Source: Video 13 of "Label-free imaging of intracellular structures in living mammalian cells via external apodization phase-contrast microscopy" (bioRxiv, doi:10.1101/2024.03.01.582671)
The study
The authors use external apodization phase-contrast (ExAPC) microscopy, a label-free method with reduced halo artifacts, to film structures inside living mammalian cells, including condensates, lipid droplets and mitochondria.

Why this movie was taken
It is part of the work on mitochondrial shape under FCCP, an uncoupler of oxidative phosphorylation that lowers mitochondrial membrane potential. It shows a small region of living U-2 OS cells (human osteosarcoma line) at 37°C, 100x oil objective, in a single panel. There is no fluorescent marker: grey levels come from phase shifts of light passing through the cell, so many kinds of structure are visible at once, not only mitochondria. Images were acquired every 1 s; 40 µM FCCP was added at frame 301 of the acquisition, about 5 min on the clock. The printed clock (h:mm:ss.ms) runs from 0:00:00.000 to 0:14:58.805. The file has about 430 distinct frames, so not every acquired image may be present. Scale bar 2.5 µm.

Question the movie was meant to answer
What is the shape of the mitochondria before and after FCCP is added, and does it change, when and in which mitochondria?

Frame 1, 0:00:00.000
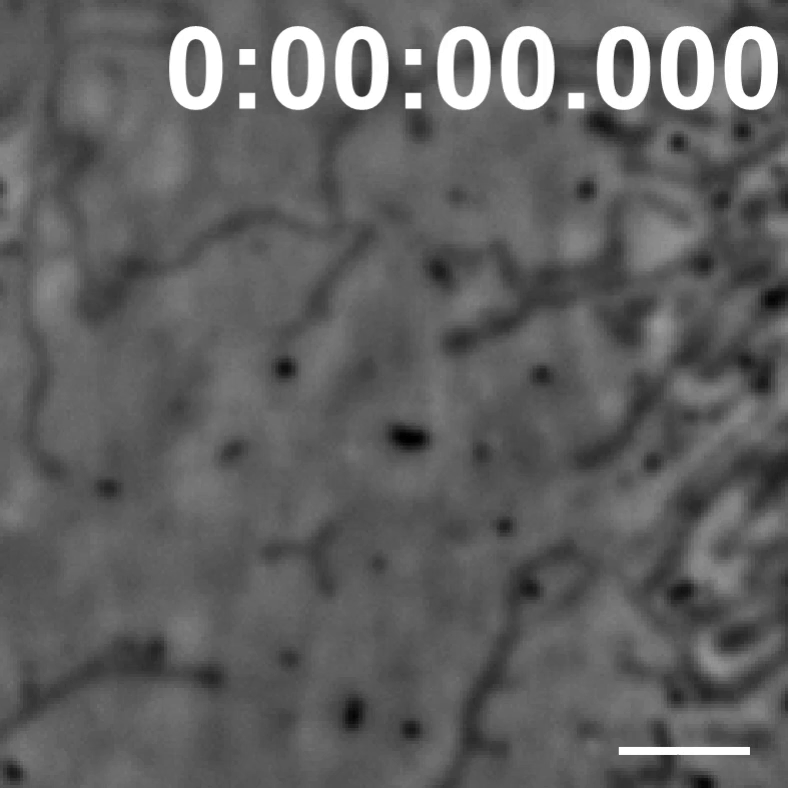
The thin, flat periphery of a U-2 OS cell holds a sparse mitochondrial network here, in its unperturbed state five minutes before FCCP. Mitochondria are double-membraned tubules whose respiratory chain pumps protons out of the matrix. The resulting potential drives ATP synthesis and also supports inner-membrane fusion through OPA1, while DRP1 divides the tubules and motors pull them along microtubules. FCCP carries protons back across the inner membrane and collapses that potential. In other cells this activates the protease OMA1, which cleaves OPA1, and tubules often fragment or round into beads and rings; the experiment asks whether, when and where that happens here.

At this moment the mitochondria are elongated: slender, gently curving threads, several microns long, some apparently branched, as in the thicker branching tubule near the crowded region. Their dense, protein-rich contents retard light, which gives the contrast. Some fainter, thinner threads could instead be ER or cytoskeletal bundles, since nothing is labelled. The compact, very dense dots are probably lipid droplets, with endosomes or lysosomes among them, so a dot alone is not evidence of fragmentation. Organelles pack together along one flank, probably the thicker cytoplasm toward the cell centre, where single mitochondria are hard to trace. No swelling or regular beading is evident, so this serves as the baseline.

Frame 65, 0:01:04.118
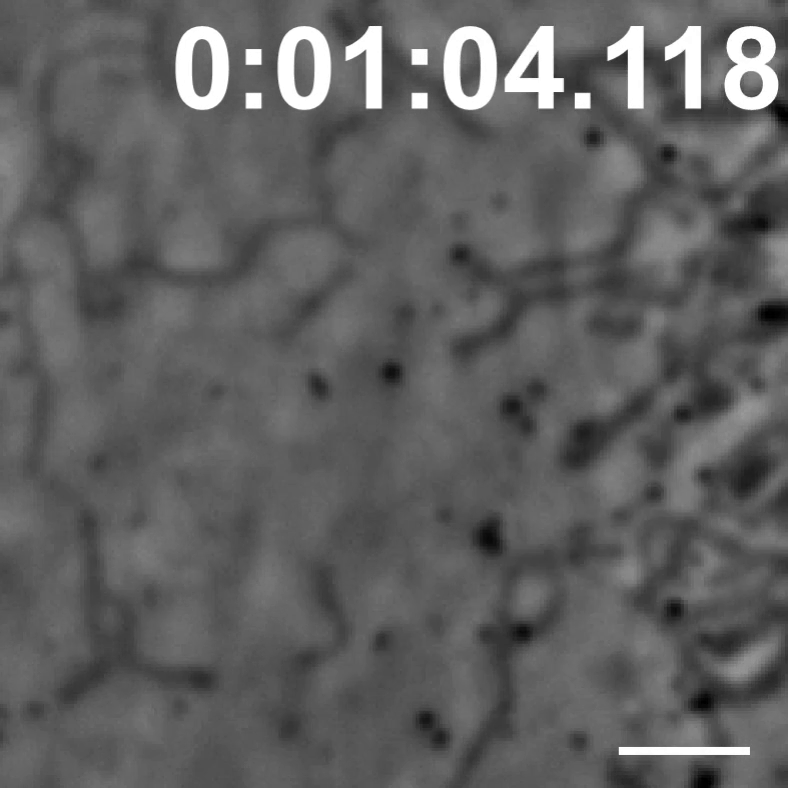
Still four minutes before FCCP, the mitochondria keep their slender tubular form while the network rearranges. The lower-left tubule shows the clearest change: by about 24 s an arm rises from it, making a three-way junction, and by 32 s a tiny loop sits at its base. By 44–46 s the arm's tip comes close to the end of the long thread above, then draws back by about a micron, and extends again after 1:00, leaving at most a faint link at 1:04. Motor-driven pulling along microtubules probably extends such arms; a brief contact is the simplest reading of the link, although a fusion would look the same without a matrix marker.

The short branched piece in the open cytoplasm bends, straightens into a rod by about 24–32 s, then kinks again, so it is flexible rather than swollen. The thick trunk beside the crowded region now resolves into two parallel strands, so my earlier "thicker branching tubule" is probably two tubules side by side.

The dense dots travel and regroup much faster than the tubules, consistent with mobile droplets or endolysosomes. Looped shapes, such as the one on the lower-right tubule, already exist without uncoupling.

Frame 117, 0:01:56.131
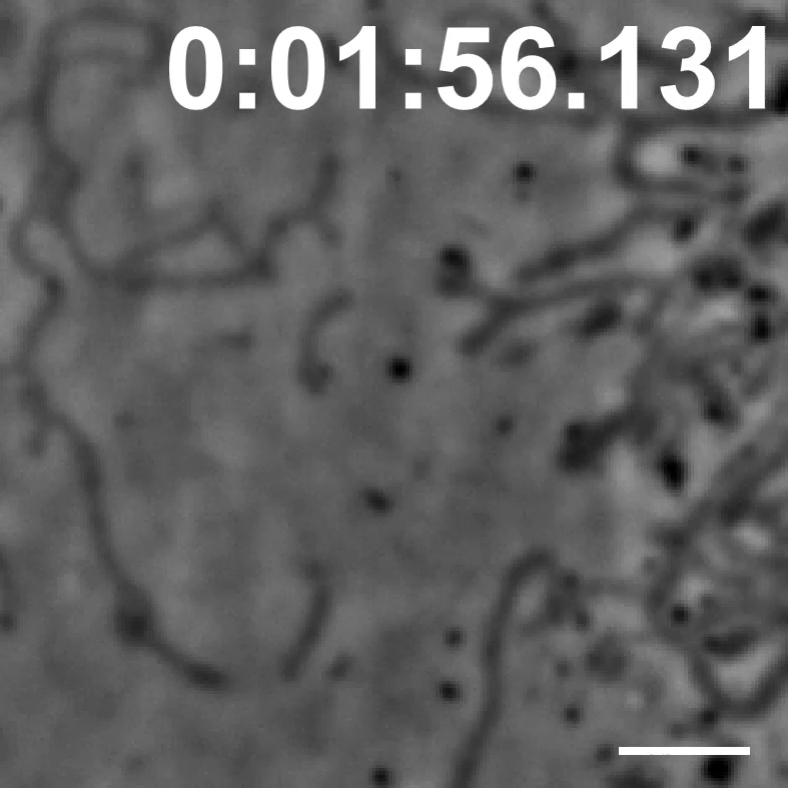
Still three minutes before FCCP, the mitochondria remain tubular, but their ends make and break contact. The lower-left thread separates from the long one above by 1:12, swings back to touch it, lies free again at 1:40, then lines up end to end from 1:48. This weakens my earlier suggestion of a fusion: brief touching or overlap fits better, though repeated fusion and fission cannot be excluded. The thread's lower arm is gone by 1:12, probably drawn in, and a dense knot remains where the junction was.

In the upper-left network, a side branch reaches along its parent tubule and, by 1:40, closes an elongated loop, perhaps by fusion. Near the crowded region, the upper of the two paired strands now shows its own free end, supporting two tubules. The lower-right loop has opened into a hook, and another tubule has bent into a hairpin.

Isolated knots, hooks and loops therefore belong to the baseline; an FCCP effect should be more widespread and lasting.

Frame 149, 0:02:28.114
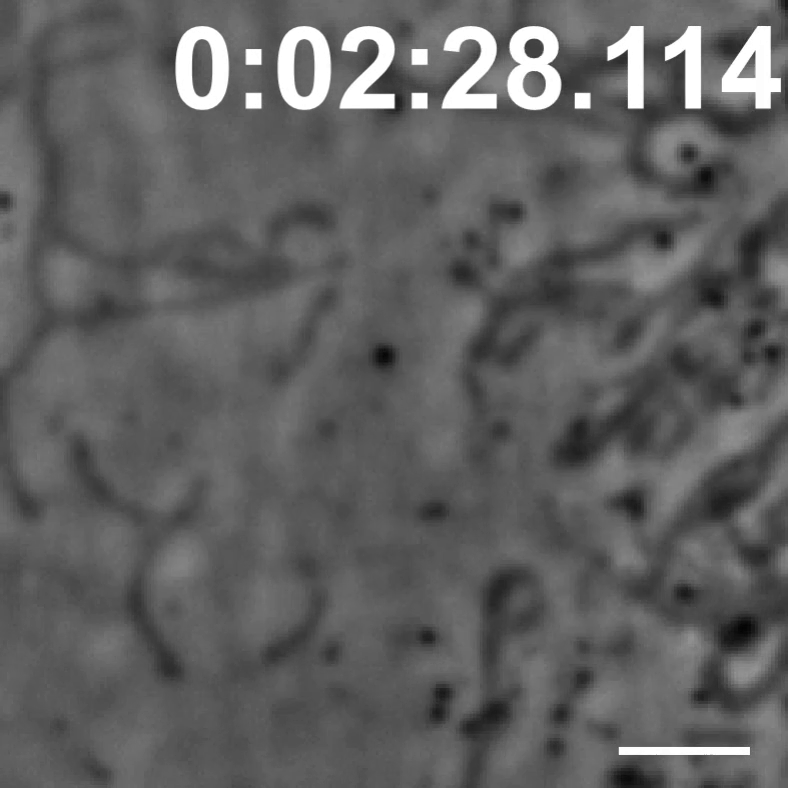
With FCCP still two and a half minutes away, the mitochondria keep their thin calibre while the network's connections change within seconds. The lower-left thread parts from the long thread above by 2:16, further supporting touching ends over a stable fusion. Its dense knot then gives way to a three-way junction by 2:24, with a new arm reaching into open cytoplasm. The knot was therefore probably a folded or retracted branch rather than a swelling, and motor pulling could have drawn it out.

In the upper-left network, the elongated loop opens and a long, straight strand reaches across the cytoplasm by 2:16, most likely along a microtubule. The lower of the paired tubules appears to fold into a narrow hairpin by 2:08, although overlap with a neighbour is possible. The lower-right hook curls back into a loop by 2:24, and the upper-right hairpin rounds toward a ring around dense dots. Local curling thus occurs, and reverses, without uncoupling.

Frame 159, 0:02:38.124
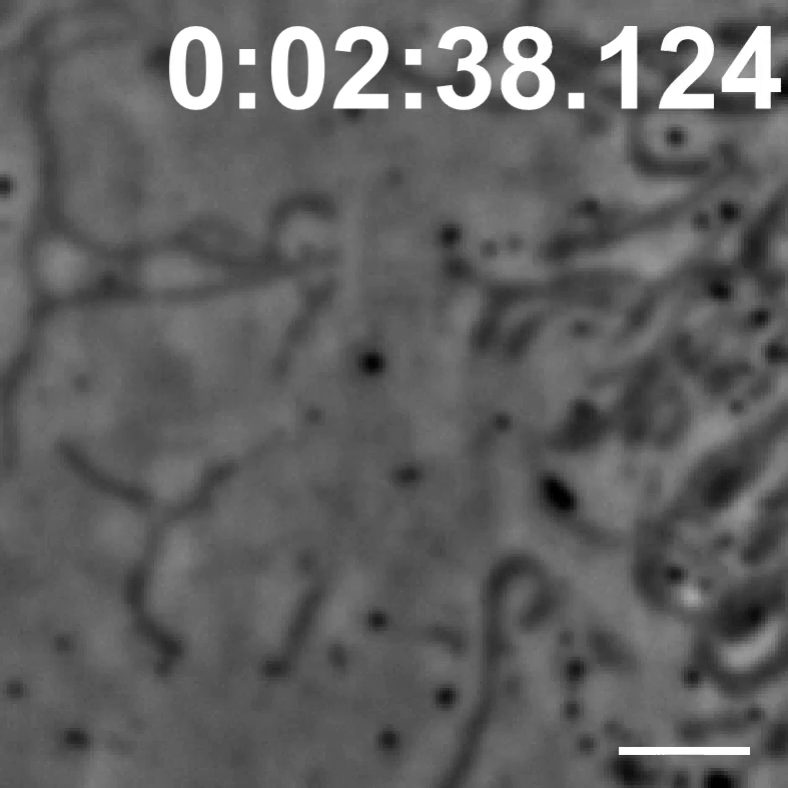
Still more than two minutes before FCCP, the mitochondria keep changing shape without swelling. Of the paired tubules, the upper strand draws away from the lower one, leaving a distinct gap and free end by 2:38. This further supports two tubules whose ends had only touched or overlapped, although a fission cannot be excluded. The lower strand's thin tail shortens, while its folded limbs remain.

The new arm of the lower-left junction lengthens into open cytoplasm, with a fainter thread ahead of it, perhaps a thin mitochondrial tip or an ER or cytoskeletal track. The short curved piece nearby straightens into a rod. The lower-right loop opens into a hook, and the dense knot on its stem clears as droplet-like bodies move aside, so that thickening was probably overlap.

A very dense, elongated body leaves the crowded region, moving about a micron in the first two seconds and then slowing, apparently trailing a thin thread. It is probably a motor-driven endolysosome or droplet, but a mitochondrial attachment is possible.

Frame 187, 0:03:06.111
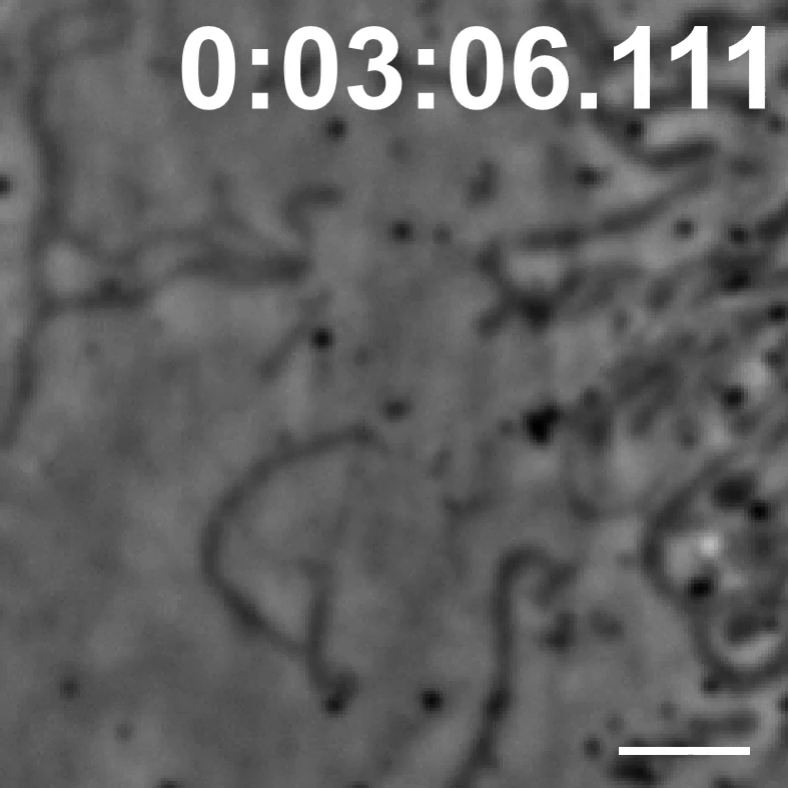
About two minutes before FCCP, the mitochondria are still thin tubules, and the lower-left one shows how completely a single organelle can remodel with its potential presumably intact. Its left arm shrinks to a stub by 2:48 and is absorbed into the bend by 2:56, while the opposite arm lengthens by 2:52, turning the Y into one long arc. Membrane probably flowed from one arm into the other under motor pulling, without needing fission. The arc's lower end then swings over and meets the neighbouring rod by 3:06; contact, overlap and fusion look alike here.

The upper of the paired tubules extends again and its tip reaches its partner by 3:06, favouring repeated touching over a lasting division. The partner's folded limbs draw into a dense knot, probably folding or overlap rather than swelling.

The upper-left straight strand slackens and gathers against its neighbour, as if tension were released. The very dense body moves back beside the crowded cytoplasm by 2:44 and stays there, still apparently linked to a thin curved thread.

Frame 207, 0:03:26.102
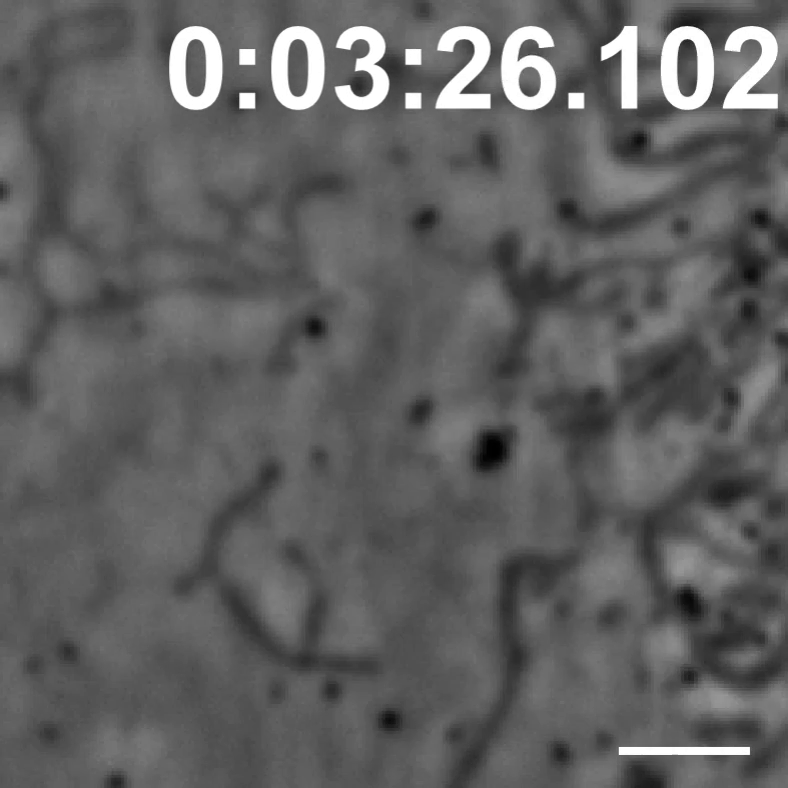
With FCCP still about a minute and a half away, the mitochondria keep branching and unbranching at a steady thin calibre. The lower-left arc's upper end draws back by about one and a half microns while its bend sharpens by 3:12 and sprouts a stub by 3:14–3:16, near where the earlier arm was absorbed; its tubular membrane is probably redistributed by local pulling. Its lower end slides past the neighbouring rod and extends beyond it, so contact or overlap explains their meeting at least as well as fusion.

The upper paired tubule parts from its partner by 3:10 as its tip thickens, touches another of the partner's limbs near 3:16, then withdraws after 3:20 and bows away: touching and parting again, rather than a lasting join. The partner's dense knot opens into a V with a tail by 3:16, with a separate dense dot lying between its limbs, then gathers into a many-armed node, which supports folding and overlap over swelling.

The very dense body sends or follows a faint thread several microns into open cytoplasm by 3:16, then moves about a micron outward as the thread disappears. This favours a transient membrane tubule or a track over a mitochondrial attachment, though its identity stays uncertain.

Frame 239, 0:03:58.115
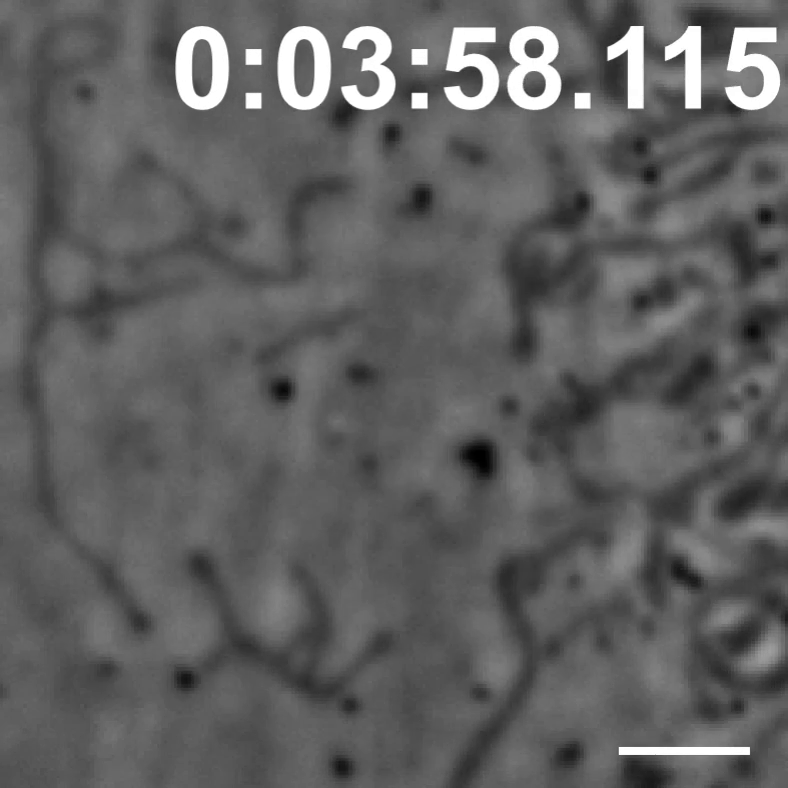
With FCCP still about a minute away, the left-hand mitochondrial network sends out a long thin tubule. It grows roughly 4 to 5 µm past the network's lower end, mostly between 3:36 and 3:48. That speed, a few tenths of a micron per second, fits kinesin-type motors pulling a tip along a microtubule. The tip comes close to the lower-left arc by 3:52, then draws back slightly, leaving a gap and a small dense end; no lasting join is evident.

The arc absorbs its stub by 3:36 while its lower part and the neighbouring rod converge into a three-armed shape. A left arm reappears by 3:52, and the rod then curls over the arc, so contact and fusion remain indistinguishable.

The many-armed node beside the crowded cytoplasm opens into a ring of about a micron by 3:48, its tail and connecting tubule intact, then loosens by 3:58. This supports folding over swelling and shows that a single ring can form before uncoupling.

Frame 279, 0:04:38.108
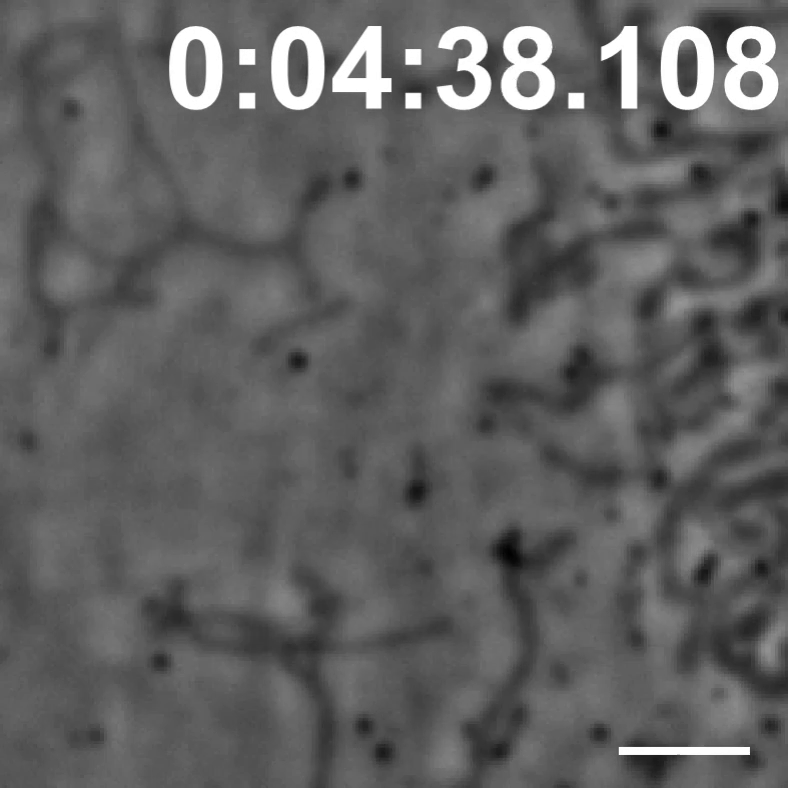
With FCCP about twenty seconds away, the mitochondria are still thin, and one tubule segment appears to change owner within seconds. Between 4:02 and 4:08 the tip of the long tubule from the left-hand network meets the lower-left arc, and a gap opens near the network, leaving a short network end and a long new arm on the arc. The arm's free end then draws several microns toward the arc by 4:18. Tip-to-side fusion followed by fission farther up would explain this; a break with simple overlap at the arc is possible, because a brief focus loss near 4:04 hides the contact.

The arc's middle broadens into a band about 0.8 µm wide from 4:10 and has a paler core by 4:22. By 4:38 it resolves into two parallel strands, so local thickening before uncoupling can come from tubules lying side by side. The arc also sends an arm past the edge of the view by about 4:30 and stretches its side arms almost straight by 4:38, most likely under motor pulling.

Beside the crowded cytoplasm, the blunt-looking node at 4:04 is defocus; it resolves into a folded tubule. Below it, another tubule curls around dense dots at 4:32 and relaxes by 4:38.

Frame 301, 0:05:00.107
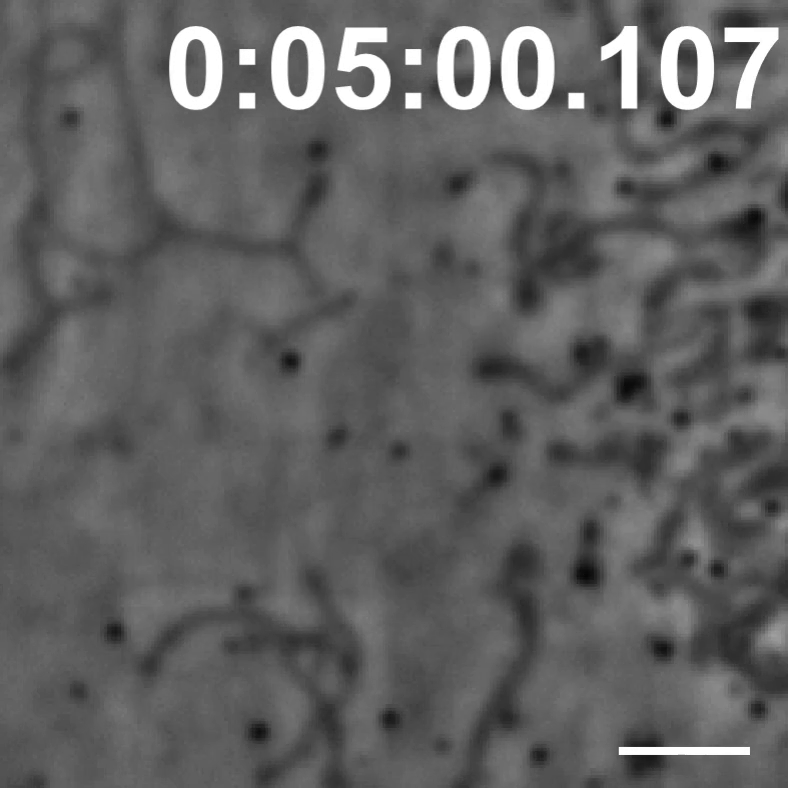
FCCP is being added about now, so this interval closes the baseline: the mitochondria enter uncoupling as thin, connected, moving tubules, with local folds but no general rounding.

The lower-left arc gives up its stretched shape. Its right arm tilts and shortens from about 4:48, and a small loop forms on the stem by 4:52 and persists at 5:00. Its broad band separates between 4:52 and 5:00 into an arch and a straight strand with its own free end, confirming paired tubules rather than a swelling. Loss of pulling at the tips is a likely cause of the slackening; the loop could be a self-fusion or simply crossing strands.

Beside the crowded cytoplasm, the folded tubule sends up a thin arm that hooks over by 5:00. A very dense body that had touched the lower-right tubule's tip leaves after about 4:40 and travels roughly 3 µm to the crowded region by 5:00, so it was a separate organelle, probably an endolysosome or droplet. The tubule's tip stays thick, and at 5:00 forms a rounded head about 0.7 µm wide on a narrow neck. That could be early constriction or a local bend; as it coincides with drug addition, no cause can be assigned.

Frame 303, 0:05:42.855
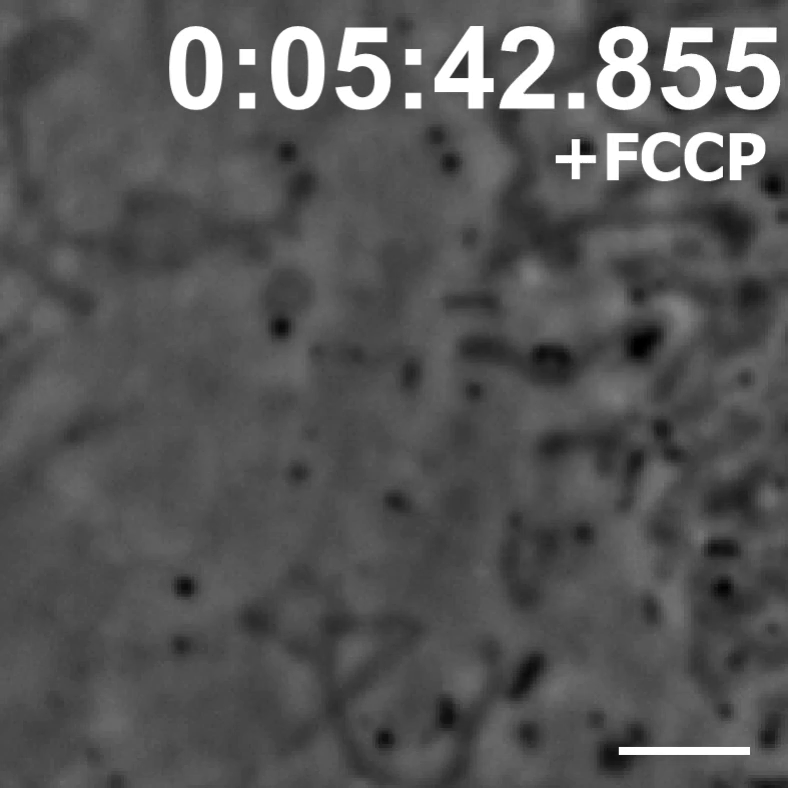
Within about 40 s of FCCP addition some mitochondria have lost their thin tubular form, in an interval that was not filmed. In the left-hand network, the former three-way junction is now a pale rounded body roughly 1.5 µm across, and one branch that met there is gone, so its membrane was probably drawn into the body. The short rod at the network's end branch is also gone; a filled disc just under 1 µm wide lies in its place, beside a dense dot as the rod did. In CCCP-treated fibroblasts, mitochondria likewise bulge at an end or midpoint within tens of seconds, and short ones round fastest (PMC5762872).

The lower-right tubule, necked at 5:00, appears to be in two parts: a small U-shaped loop where its head was and, below a gap of about a micron, a stump that curves into the lower-left stem. Division at the neck would explain this, but retraction beside another small mitochondrion is possible. The lower-left tubule still forms a loop and crossing strands, and a blunt tubule survives beside the crowded cytoplasm.

The whole field is darker from here on, but tubule contrast against its surroundings is unchanged, so general matrix dilution is not shown. Widespread fragmentation is not established.

